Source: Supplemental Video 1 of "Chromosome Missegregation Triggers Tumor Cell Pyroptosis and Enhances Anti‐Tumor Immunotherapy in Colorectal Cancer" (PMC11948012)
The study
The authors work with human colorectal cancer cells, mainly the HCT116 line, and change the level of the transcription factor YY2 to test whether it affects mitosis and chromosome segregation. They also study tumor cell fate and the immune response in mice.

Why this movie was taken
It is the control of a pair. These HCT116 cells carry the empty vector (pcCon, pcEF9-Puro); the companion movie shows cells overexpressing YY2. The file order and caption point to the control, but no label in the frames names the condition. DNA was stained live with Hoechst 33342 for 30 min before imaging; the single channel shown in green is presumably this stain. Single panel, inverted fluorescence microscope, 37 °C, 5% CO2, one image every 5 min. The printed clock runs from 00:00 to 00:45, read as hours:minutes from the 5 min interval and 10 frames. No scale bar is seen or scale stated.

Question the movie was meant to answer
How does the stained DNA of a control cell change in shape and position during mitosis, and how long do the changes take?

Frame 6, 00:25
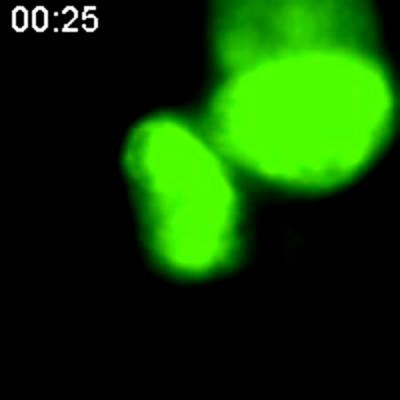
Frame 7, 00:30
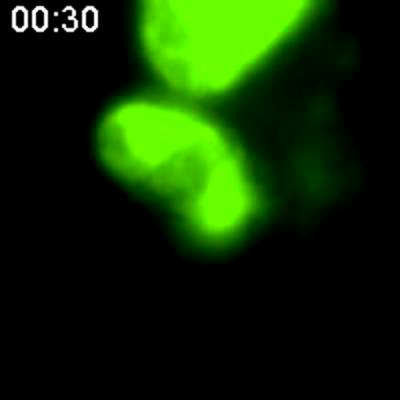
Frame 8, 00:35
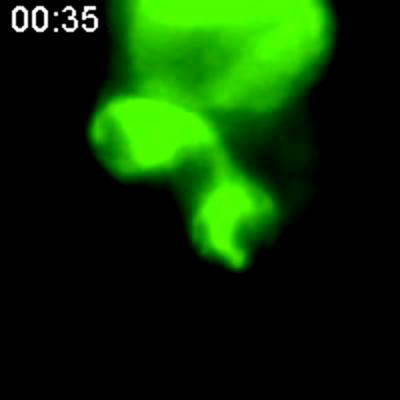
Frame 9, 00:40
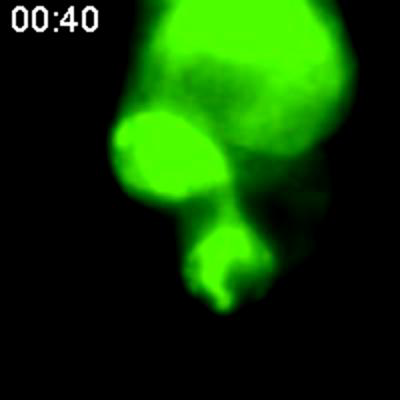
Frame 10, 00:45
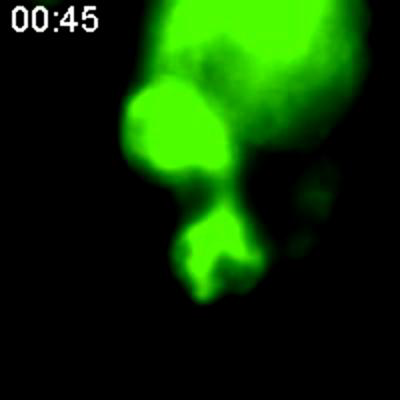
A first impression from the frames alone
The strand continues the unbroken back of a one-sided opening, as if sister DNA unlinked on one side first. Seen: at 00:30 the dense DNA forms a bent arc, with a dim pocket on the side away from the neighbour and continuous chromatin on the other side. From 00:35 to 00:45 the surviving strand runs along that same continuous side; it lengthens, dims at its middle and never visibly breaks, and the smaller mass tapers into it. Known: unresolved catenanes, fused chromosomes or incomplete cohesin removal can tether anaphase sets. Inference: chromosomes on one flank may have parted while one or a few on the other stayed linked, so the sets swung open like a hinge. This would be a segregation fault in a cell presumed to carry only the control vector. A tilted spindle with trailing arms or projected overlap remains a rival.

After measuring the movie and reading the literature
One-sided DNA link in a control division
In one control cancer cell the two DNA masses look joined along one side as they part, but tilted, blurred masses or an ordinary DNA bridge can explain this, and nothing shows that sister DNA unlinked on one side first.

In one control division the stained DNA becomes a bent arc as anaphase begins, and the two masses stay joined, on the display, along one side. What joins them is untested: there is no depth, no frame inside the decisive 5 min, and no marker of linked DNA.

The ridge lies about 20-28 px to one side of the line between the masses from 00:30 to 00:45, dims (join level 244, 180, 166, 138) and never breaks. Two details of the first reading fail. The pocket is a shelf at about 70% of display maximum, not a gap, and the gap between clipped masses jumps to 49 px at 00:35 and then holds or falls. The ridge's side says little, since it sits within about 6 px of where the outlines come closest. Both masses are clipped and frame 7 is displayed differently.

All 5 other movies opened keep signal between their masses, and 1 of 5, a wild-type cell, shows the same bent arc. None clearly shows a ridge as narrow. Plates turn strongly: 74 degrees in 5 min here, 84 degrees over 10 min in Video 5, and Video 7's plate is seen face-on before it divides. This cell finally divides almost along its 00:25 plate, so it turned or tilted. A hinge would need about 67 degrees of rotation plus opening in one unseen interval.

Some results favour a real bridge. The ridge is narrower than elsewhere and exceeds modelled haze by 53-72 grey levels, though only 1.4-2.2 times the model's error, against 22 for a synthetic bridge. A printed still of a BUB1B-knockdown cell with both plates edge-on shows a clean gap, so joined masses are not inevitable in this assay. That contrast fits tilt or a bridge equally, and I raised the bridge for it.

The paper prints this cell in Figure S1M without comment and reports about 14% missegregation in control HCT116, so a bridged control would be unsurprising. Bridges that rarely break are described in PMC4718638; their origins are reviewed in PMC7464157, and a related dye with light can make them (PMC10509460). Only the flank-first order would be new, and it has no direct support.

Commitment: tilted, blurred anaphase 55%, ordinary bridge or trailing arms 38%, one-sided unlinking 5%, dye damage alone 2%. A z-stack at 30 s intervals would tell the first two apart.

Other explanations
(1) A real chromatin bridge or trailing arms at the edge of the set, with no one-sided order of unlinking: about 38%. For: narrow ridge, taper, excess over modelled haze, clean gap possible in this assay, and the paper's plots read about 14% bridges plus laggards in pcCon HCT116 (about 10% in S9E). Against: excess only 1.4-2.2 SD; the same model gives -102 to +96 in other movies without an identified bridge; no depth.
(2) Hinge, one flank unlinked first: about 5%, 0 of 1 cells with the opening itself seen. For: arms at 00:30 lie at 171 and 85 degrees and meet on the ridge side. Against: their bisector is about 38 degrees while the plate 5 min earlier was at 105, so about 67 degrees of rotation is needed as well; no frame of the opening; no marker. A 74 degree turn did occur from 00:15 to 00:20, so it is not excluded.
(3) Dye and light damage entangling chromosomes, as sole cause: about 2%. Reported for SiR-Hoechst with light (PMC10509460); no undyed control here.

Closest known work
Nearest: PMC4718638 (opened, passages): anaphase chromosome bridges keep kinetochore attachment and rarely break, like a link that dims without breaking; other cells, with kinetochore markers, and no hinge in the passages read. PMC11948012 (source, opened): same cell printed; bridges counted in fixed controls; no live bridge or hinge described. PMC7464157 (opened, passages): review of Hoechst-positive chromatin bridges and their origins; ultrafine bridges would not stain. PMC10509460 (opened, passages): SiR-Hoechst plus light makes anaphase bridges; other dye and lines. PMC3688943 (opened, passages): spindle tilt in HeLa measured in z; supports the projection reading. PMC2938479 (abstract only): yeast sisters separate gradually from centromere to telomere, an order along one chromosome rather than across the plate. Left as new: only the unsupported idea that the plate opens flank first. 7 searches found no paper on it, which is weak evidence.

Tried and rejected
Peak-to-saddle ratio: does not separate this cell from the other five (0.54 against 0.46-0.58). Sum of free-side halos: predicts 176, 89, 210 against 185, 178, 138; inconsistent, dropped. Fitted haze model: passes both synthetic controls but fits real frames too poorly; it leaves excess here (against pure blur) and gives both signs elsewhere. In main frame 10 its mask A merged with the neighbour (major axis 251 px), so that frame's excess of 53 is unreliable. Area ratios were not used because masks are clipped and level-dependent. No physical scale is printed in the movie, so all lengths are in pixels.

